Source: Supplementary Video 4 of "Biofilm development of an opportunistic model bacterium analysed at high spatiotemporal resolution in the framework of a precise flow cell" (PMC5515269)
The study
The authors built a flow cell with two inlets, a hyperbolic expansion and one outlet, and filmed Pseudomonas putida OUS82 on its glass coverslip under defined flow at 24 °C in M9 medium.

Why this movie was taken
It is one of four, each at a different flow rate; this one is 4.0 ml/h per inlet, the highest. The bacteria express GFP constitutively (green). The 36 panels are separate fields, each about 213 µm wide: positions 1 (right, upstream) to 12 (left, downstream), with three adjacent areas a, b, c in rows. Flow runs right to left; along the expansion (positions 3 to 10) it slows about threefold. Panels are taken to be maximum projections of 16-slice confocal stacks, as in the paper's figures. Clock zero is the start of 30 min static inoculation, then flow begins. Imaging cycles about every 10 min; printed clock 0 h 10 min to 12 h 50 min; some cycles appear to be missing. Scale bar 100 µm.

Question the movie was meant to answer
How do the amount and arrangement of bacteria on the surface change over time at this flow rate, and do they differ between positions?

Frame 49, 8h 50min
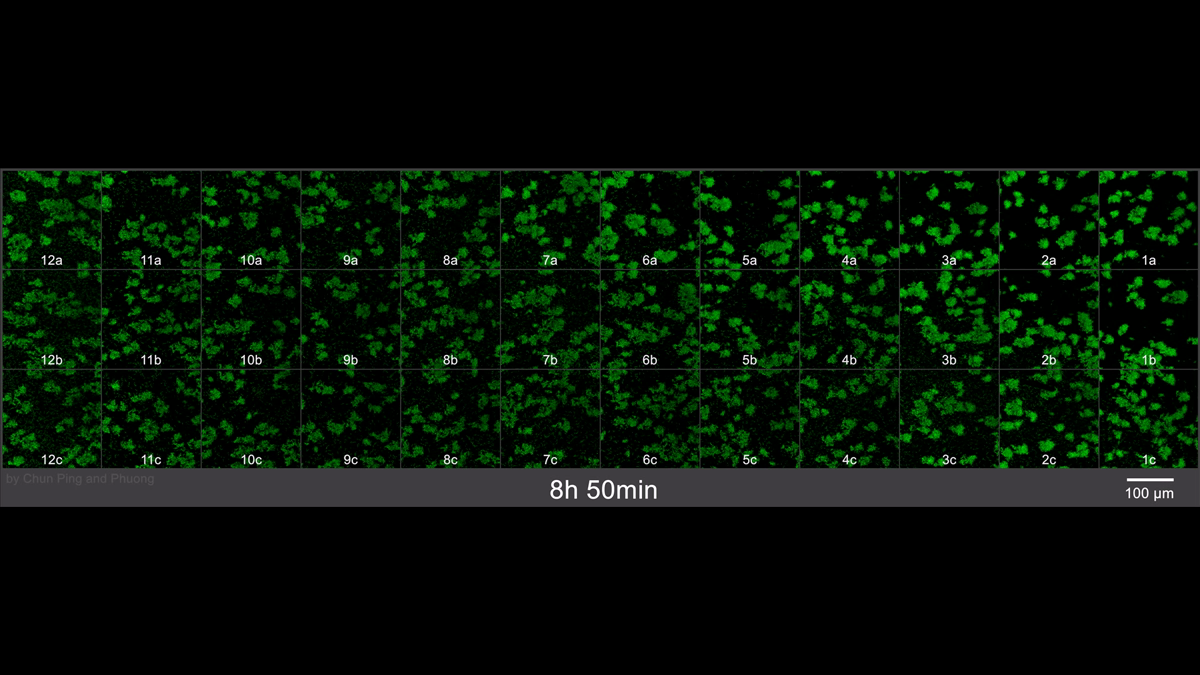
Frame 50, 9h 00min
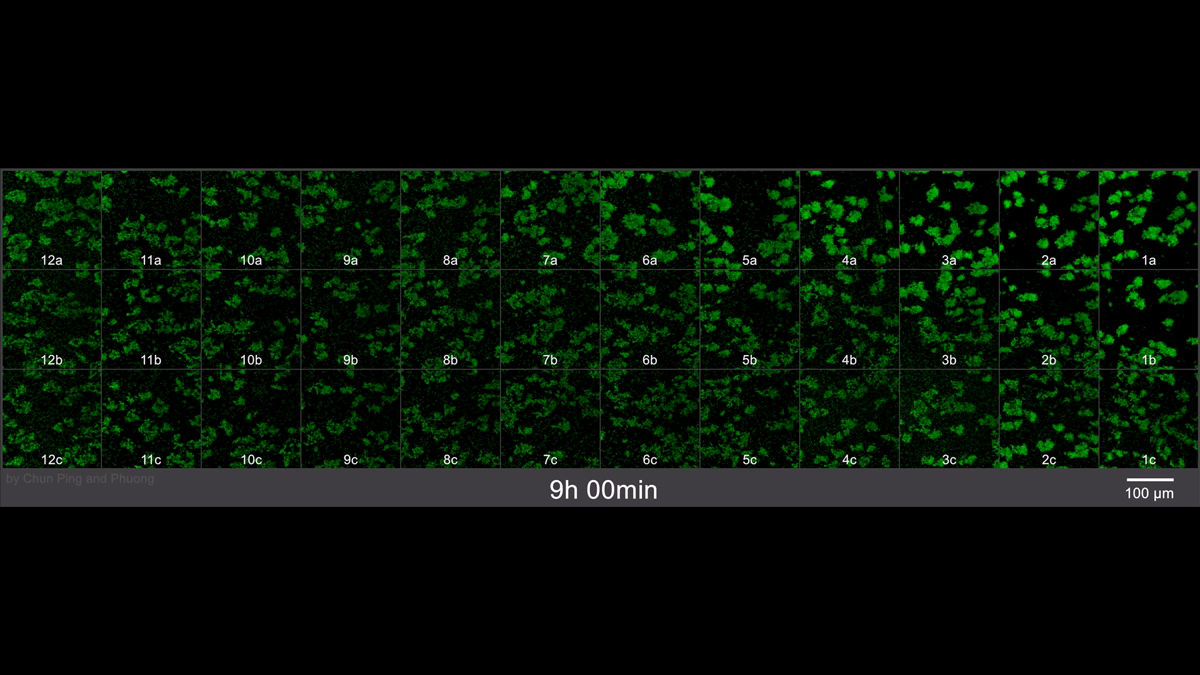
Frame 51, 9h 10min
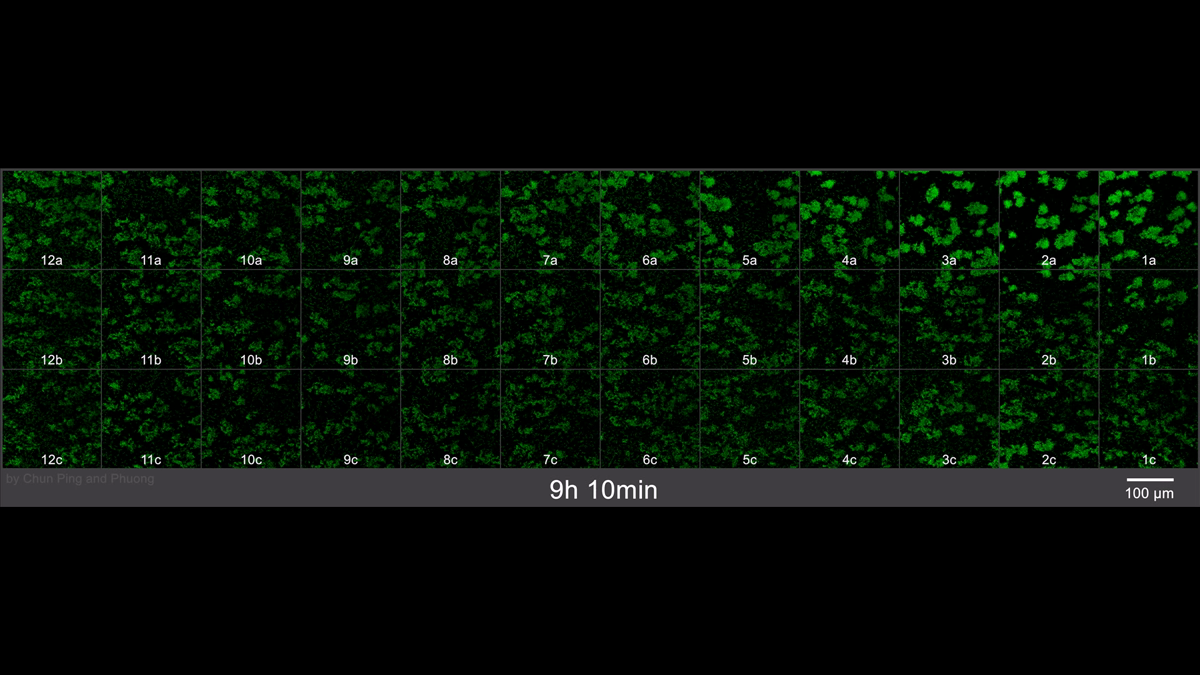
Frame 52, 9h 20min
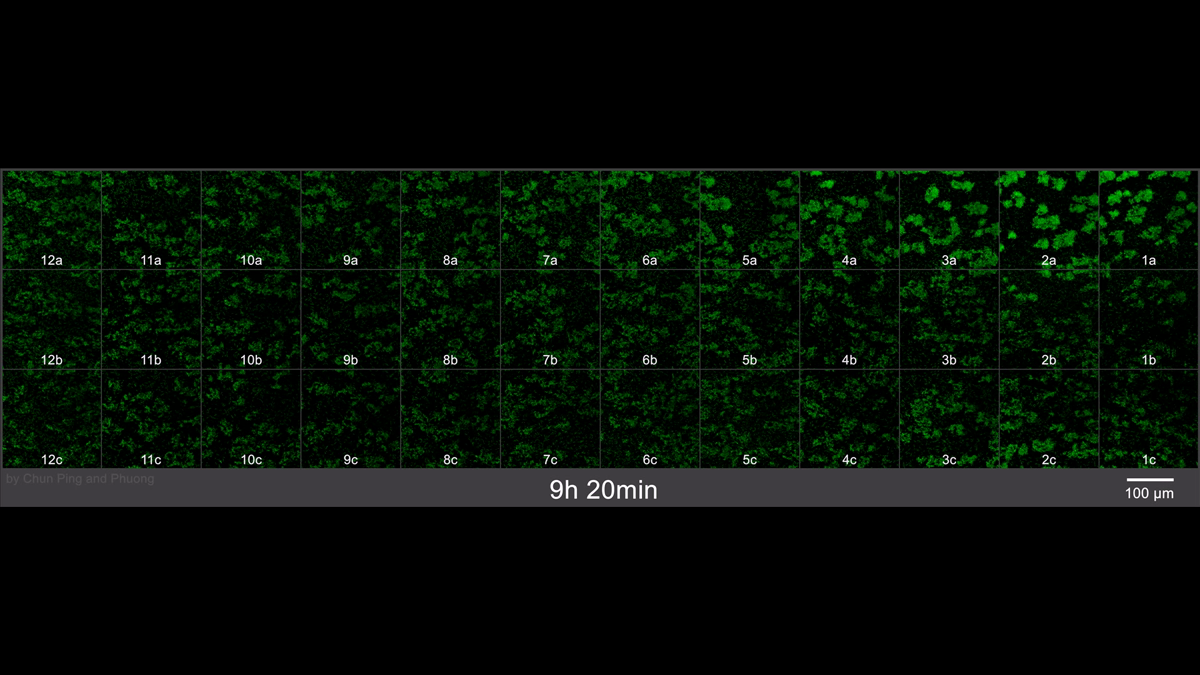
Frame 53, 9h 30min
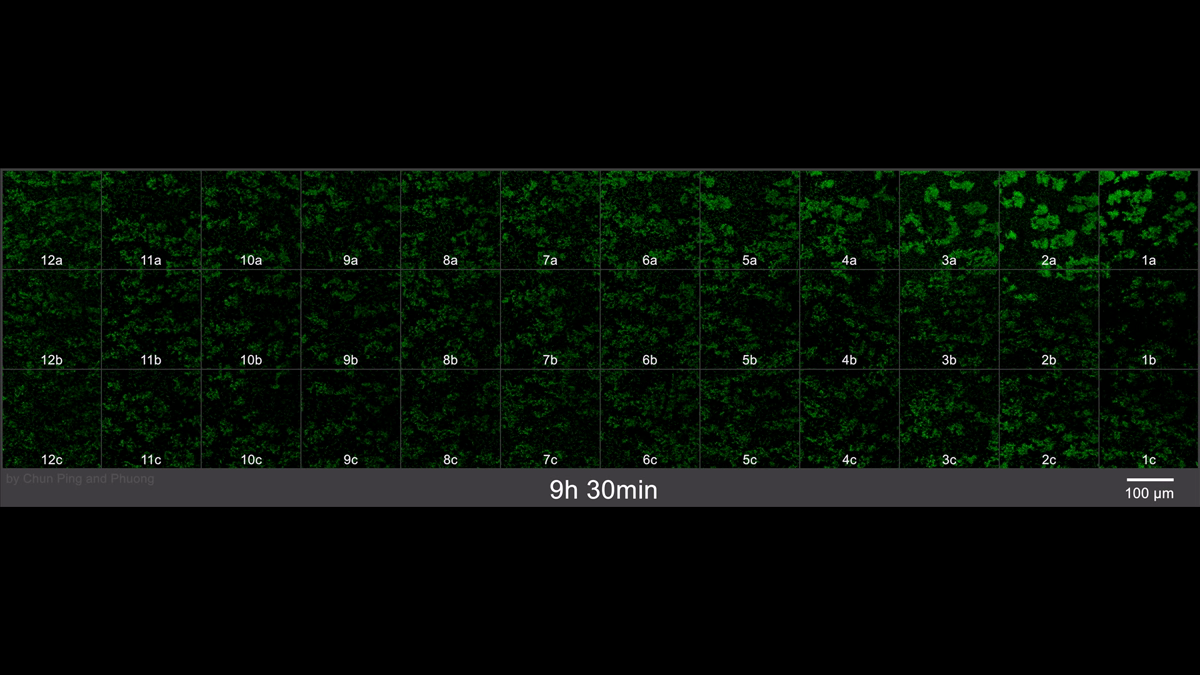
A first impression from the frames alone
The order reverses at the upstream end: position 1 loosens before position 2, as if a second front enters with the flow. Seen: 1c frays at 8h50 while lower 2c stays bright until about 9h20; the 1a chain breaks at 9h20 while 2a stays compact until 9h30; 1b becomes nearly bare while 2b keeps grains and a small remnant. The last bright colonies lie in 2a-3a, with another late patch in 2c-3c, rather than at the most upstream fields. Dispersal may therefore have a downstream-born front plus a second cue or cause at the inlet side. Candidates (inference): depleted medium or signal from biofilm upstream of position 1, cells released upstream, or higher shear removing already weakened cells sooner. The last could explain faster clearing but less easily earlier internal loosening. Part of the offset could come from scan order within a 10 min cycle. In row c, 2c itself is patchy.

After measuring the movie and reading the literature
Inlet-end biofilm breaks up unevenly, not reversed
In one run at the fastest flow, colonies nearest the inlet lost half their brightness sooner than those just downstream in two of three rows (clearly in only one), with no average difference in when loss began, so a second breakup front from the inlet is not supported and the authors' own plots already contain the small dip.

Three tests the claim needs could not be run: imaging upstream of position 1, correction for scan order, and a repeat at 4.0 ml/h. Everything below is one run.

The reader saw colonies of Pseudomonas putida nearest the inlet loosen before their downstream neighbours and proposed a second front entering with the flow. A small dip is there; the front is not supported.

I fixed colony pixels before dispersal and timed their loss. The method recovers the known downstream-to-upstream front in the slowest movie, 363 to 427 min. At 4.0 ml/h, position 1 reaches half loss before position 2 in two of three rows, but by more than one imaging cycle (9 min 20 s) only in row a. Row b does the reverse. Across six lateral bands it is three of six. With band and crowding in the model, position 2 lags by 1.8 min at 80% (CI -2.1 to 5.1) and 6.8 min at half loss (1.9 to 11.9); position 3 does not differ from position 1. The reader's refutation criterion, offsets no larger than scan delay, is met on average but not in row a. One stated example fails: 2c began falling with or before 1c, except along its lower edge.

No clear dip appears in any of the three slower movies, where spent medium should matter more (inference). No position-1 field shows a significant upstream-first gradient. The shear candidate conflicts with the paper's centreline velocities, lower at 1 than at 2.

The larger pattern is lateral: row c precedes row a at 12 of 12 positions, by 26-41 min at positions 1-3. At 1.5 and 0.5 ml/h the order is opposite, and at 0.1 ml/h there is none; much of the 0.5 ml/h difference is within a scan cycle. Crowded colonies go earlier at 4.0, 1.5 and 0.5 ml/h, not significantly at 0.1, but crowding explains neither the dip nor the row difference. Separate inlet streams and junction flow are plausible and untested.

The paper says dispersal always runs from 12 to 1, yet Figs 5g and 6a plot a peak near position 3 and a dip at 1 with wide bars, and Video 5 plots 2a and 3a outlasting 1a. Videos 6, 10 and 11 remain unopened. Starvation-driven dispersal and flow-biased signal transport offer ordinary mechanisms. I score it low: a weak, already plotted exception.

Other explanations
(1) Second front from depleted medium, signal or cells from upstream biofilm: about 12%. For: 1a before 2a by 12-14.5 min; T50 model offset 6.8 min; slopes inside 1a and 1c have the predicted sign. Against: row b opposite; no T80 offset; no significant within-field gradient in 3 of 3 position-1 fields; absent in 3 of 3 slower movies, where accumulation should be stronger. Upstream not imaged, so not excluded.
(2) Scan timing within the 9 min 20 s cycle: about 13% as sole cause. For: average offset below one cycle. Against: row a and 2 of 6 bands exceed a cycle; rows differ in sign. Whether Fig 6a times are scan-corrected cannot be checked without Supplementary Table 3.
(3) Sampling noise, 3-8 colonies per panel, one run: about 12%. For: T50 colony p values 0.085-0.52; wide SD bars in Fig 6a. Against: T50 bootstrap excludes zero; the paper plots a dip too, though from the same run.
(4) Higher shear at position 1: about 3%. Against: centreline velocity is lower there. Wall shear on the glass was not measured.

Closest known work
PMC5515269 (source, opened in full): nearest. Same data; plots the maximum near positions 2-3 and the dip at 1. Differs: states a single 12-to-1 course and does not discuss the dip or rows. Left as new here: only the row-resolved timing and the test showing the dip is absent at onset and reversed in row b.
PMC5741744 (opened, passages): starvation triggers P. putida dispersal through the stringent response, BifA and LapG; a possible mechanism, no position map.
PMC7500354 (opened, passages): numerical model; signal travels much less far upstream than downstream and flow dilutes it; no dispersal order or junction.
PMC4309448 (abstract only): quorum sensing and single-cell escape in P. putida microcolonies; no positions.
PMC4895183 (abstract only): vortical flow at stenoses and junctions promotes P. putida adhesion; not dispersal.
Searches: checks.

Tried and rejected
Texture (CV) as an onset clock: medians put 1 before 2 in rows a and c and after 2 in row b, but not significant and coarse at 10 min steps. Within-field slopes: not significant. Density as the full explanation: leaves the T50 offset. Colony segmentation failed for small colonies in slower movies; panel masks replaced it and recover the 12-to-1 front at 0.1 ml/h (T80 363 to 427 min), a positive control. Tile times at 12c, 0.5 ml/h were discrepant and unused. Display-gain jumps that affect all panels alike cannot change within-frame order; panel-specific gain, as seen at 6h30, was not seen but not excluded during dispersal.

